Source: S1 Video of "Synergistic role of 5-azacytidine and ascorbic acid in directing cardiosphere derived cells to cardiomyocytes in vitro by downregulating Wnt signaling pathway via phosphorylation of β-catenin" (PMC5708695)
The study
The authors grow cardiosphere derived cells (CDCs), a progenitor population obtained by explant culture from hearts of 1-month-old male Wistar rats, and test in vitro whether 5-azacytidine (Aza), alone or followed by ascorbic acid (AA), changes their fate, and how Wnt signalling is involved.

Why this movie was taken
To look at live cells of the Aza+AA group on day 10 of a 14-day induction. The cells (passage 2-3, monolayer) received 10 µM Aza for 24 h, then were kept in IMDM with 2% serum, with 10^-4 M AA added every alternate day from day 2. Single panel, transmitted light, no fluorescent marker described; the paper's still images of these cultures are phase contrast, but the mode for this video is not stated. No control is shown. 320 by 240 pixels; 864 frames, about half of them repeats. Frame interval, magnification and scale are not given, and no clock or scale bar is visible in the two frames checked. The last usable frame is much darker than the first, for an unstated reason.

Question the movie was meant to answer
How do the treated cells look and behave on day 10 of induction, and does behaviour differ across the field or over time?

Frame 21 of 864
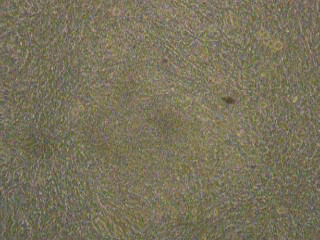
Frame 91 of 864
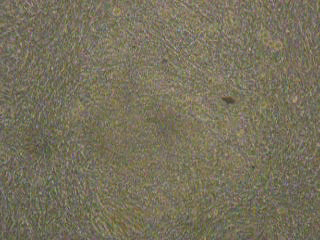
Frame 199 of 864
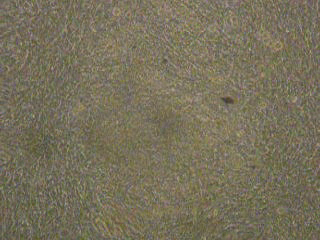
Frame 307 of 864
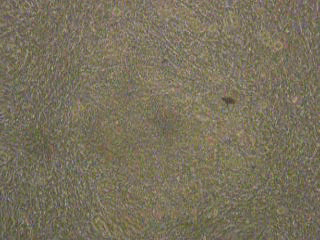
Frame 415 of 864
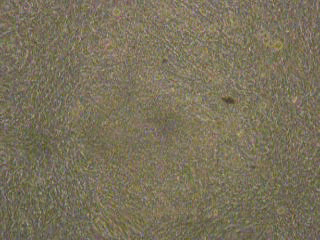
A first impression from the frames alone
The beat interval drifts smoothly up and down instead of jittering at random. From the noted beat frames, successive intervals are about 60, 48, 38, 42, 52, 61, 79, 66, 60, 56, 52, 64, 88 and 50 frames. They shorten, lengthen, shorten and lengthen in runs, with only four turning points where about eight would be expected from independent intervals. The earlier notes call the rhythm irregular and do not describe this order. Inference: a slow variable such as calcium-store load, pacemaker current, metabolism or temperature may modulate the trigger, giving a waxing and waning cycle of roughly 400 frames. The test is post hoc on 14 intervals, and fewer than two full cycles are seen. A missed beat could create the longest pauses: half of 79 or 88 is near the shortest intervals. The gradual rise and fall around 79 argues against that there, but the 88 is less protected.

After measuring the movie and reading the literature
Slow, uneven heart-cell beats lengthen and shorten gradually
In one short film of a slowly beating patch of rat heart-derived cells, the gaps between 15 beats lengthened and shortened in runs, which is probably the slow wandering already known in cultured heart muscle, and 14 gaps are too few to show a cycle.

The decisive tests cannot be run: there is no longer record, known clock, temperature, calcium signal or drug. The one available replication, the day-14 movie, does not repeat the pattern (0 of 1). What follows concerns one patch, 15 beats and 14 intervals.

On day 10 a central patch of treated cardiosphere-derived cells twitches 15 times. All 15 listed beats stand clear of background: weakest score 0.39, largest quiet-frame score 0.064. The intervals, in frames, are 60, 48, 38, 42, 52, 61, 80, 65, 60, 56, 52, 64, 88 and 50. The first reader's list is right.

Could the longest pauses hide a beat? Scores inside them never exceed 0.045, and no local block rises above z=2.9. When I injected a twitch as weak as the weakest seen, it was recovered at 71 of 71 positions; at half that size at 51-60 of 71, and at a quarter at only 5-6. Full-strength misses are therefore excluded; very weak ones, or firing without contraction, are not.

Is the order real? There are four turning points where about 7.6 are expected (p=0.024). Across four order statistics the corrected p is 0.022, though the pattern was noticed before it was tested. Against it, lag-1 correlation gives p=0.06, the von Neumann ratio p=0.10, splitting both long intervals removes the correlation (p=0.25), and the final step from 88 to 50 is abrupt. "Smoothly" is too strong. A sinusoid near 370 frames fits with R2 0.68, but shuffled intervals typically give 0.42. Two cycles cannot establish a cycle.

The day-14 movie is highly regular, with a period shift of about 5%. A large acceleration in my earlier analysis was an aliasing error.

Stage disturbances near frames 699 and 751-757 lie inside the 88-frame pause; none lies in the 80-frame pause. Cooling, handling and camera-clock effects stay open.

The source text read gives only average rates, and Figs 3, 4 and 7 show no beating. Correlated, often 1/f-like intervals are already known in cardiomyocyte cultures, including neonatal rat monolayers cited in PMC9541716 and hiPSC aggregates in PMC6403385. Only the cell source is new.

My judgement (inference): ordinary correlated wandering of a weak focus, about 55%; chance ordering, about 25%. A calcium-store, current or metabolic modulator is untested. Interest is low.

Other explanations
1. Independent irregular intervals ordered by chance: about 0.25. For: lag-1 p=0.06, von Neumann p=0.10, pattern noticed before testing. Against: turning points, p 0.007-0.024, and corrected p=0.022.
2. A true slow cycle of about 370-400 frames (calcium store, pacemaker current or metabolism): about 0.07. For: sinusoid R2 0.68, p 0.015-0.025. Against: about two cycles; shuffled median R2 0.42; AR(1) noise reaches 0.68 in 6.8% of runs; absent in S2.
3. Handling, temperature or stage disturbance: about 0.06. For: whole-field motion near frames 503-505, 699 and 751-757 and a lasting step at 573; two disturbances (699, 751-757) lie inside the 88-frame pause. Against: none in the 80-frame pause or the early fast run. Temperature not recorded.
4. Uneven camera clock: about 0.05. For: repeated frames, unknown clock. Against: no repeats among kept frames. Drops before encoding cannot be excluded.
5. Missed beats in the long pauses: about 0.02. For: half of 79 or 88 is near the shortest intervals. Against: injection recovered 71 of 71 weakest-size twitches. Twitches under about half the weakest seen, or firing without contraction, are not excluded.

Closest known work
Nearest: PMC9541716 (passages opened), murine cardiomyocyte cultures; it states that power-law beat-rate variability was shown earlier in neonatal rat ventricular monolayers, isolated cardiomyocytes and stem-cell-derived embryoid bodies. Same: serially correlated spontaneous intervals in rodent cultures. Differs: electrode recordings of primary cells. Left as new: only the cell source (Aza+AA-treated CDCs), in one patch.
PMC6403385 (passages opened): hiPSC-CM aggregates, positive correlation between consecutive intervals; human, about 1600 intervals.
PMC5106508 (passages opened): hiPSC-CMs, fractal correlations at baseline in 30-min recordings.
PMC6773847 (passages opened): most Poincare plots of hESC/hiPSC-CM intervals are ellipsoid.
PMC5684290 (passages opened): cardiomyocyte interval CVs of 12-149%, making CV 0.23 ordinary; not about order.
PMC4452796 (passages opened): neonatal rat monolayers, 30 s videos, amount of variability by substrate, not order.
PMC8178324 (passages opened): cluster and single-cell interval CVs from video.
No paper on interval order in beating CDCs was found in the eight searches.

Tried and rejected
Missed full-strength beats in the long pauses: rejected by global template, 30-pixel blocks and injection.
Smooth acceleration on day 14 from 14 to 11 frames: a check seemed to show it; folding revealed two peaks per about 9.7 frames, so the peak picking was an alias of a faster beat. Harmonic fits replaced it, and the S2 intervals of checks are not used.
Dropping the last interval strengthens the order (r=0.42, p=0.02) but is selective; splitting only the 88 gives p=0.003, splitting both long intervals 0.25. The result is fragile to single intervals.
Twitch strength was not used, because 2-frame sampling changes its apparent height.
A check returned no output; a check failed on syntax.
Conversion to seconds was rejected: the frame rate is unknown.

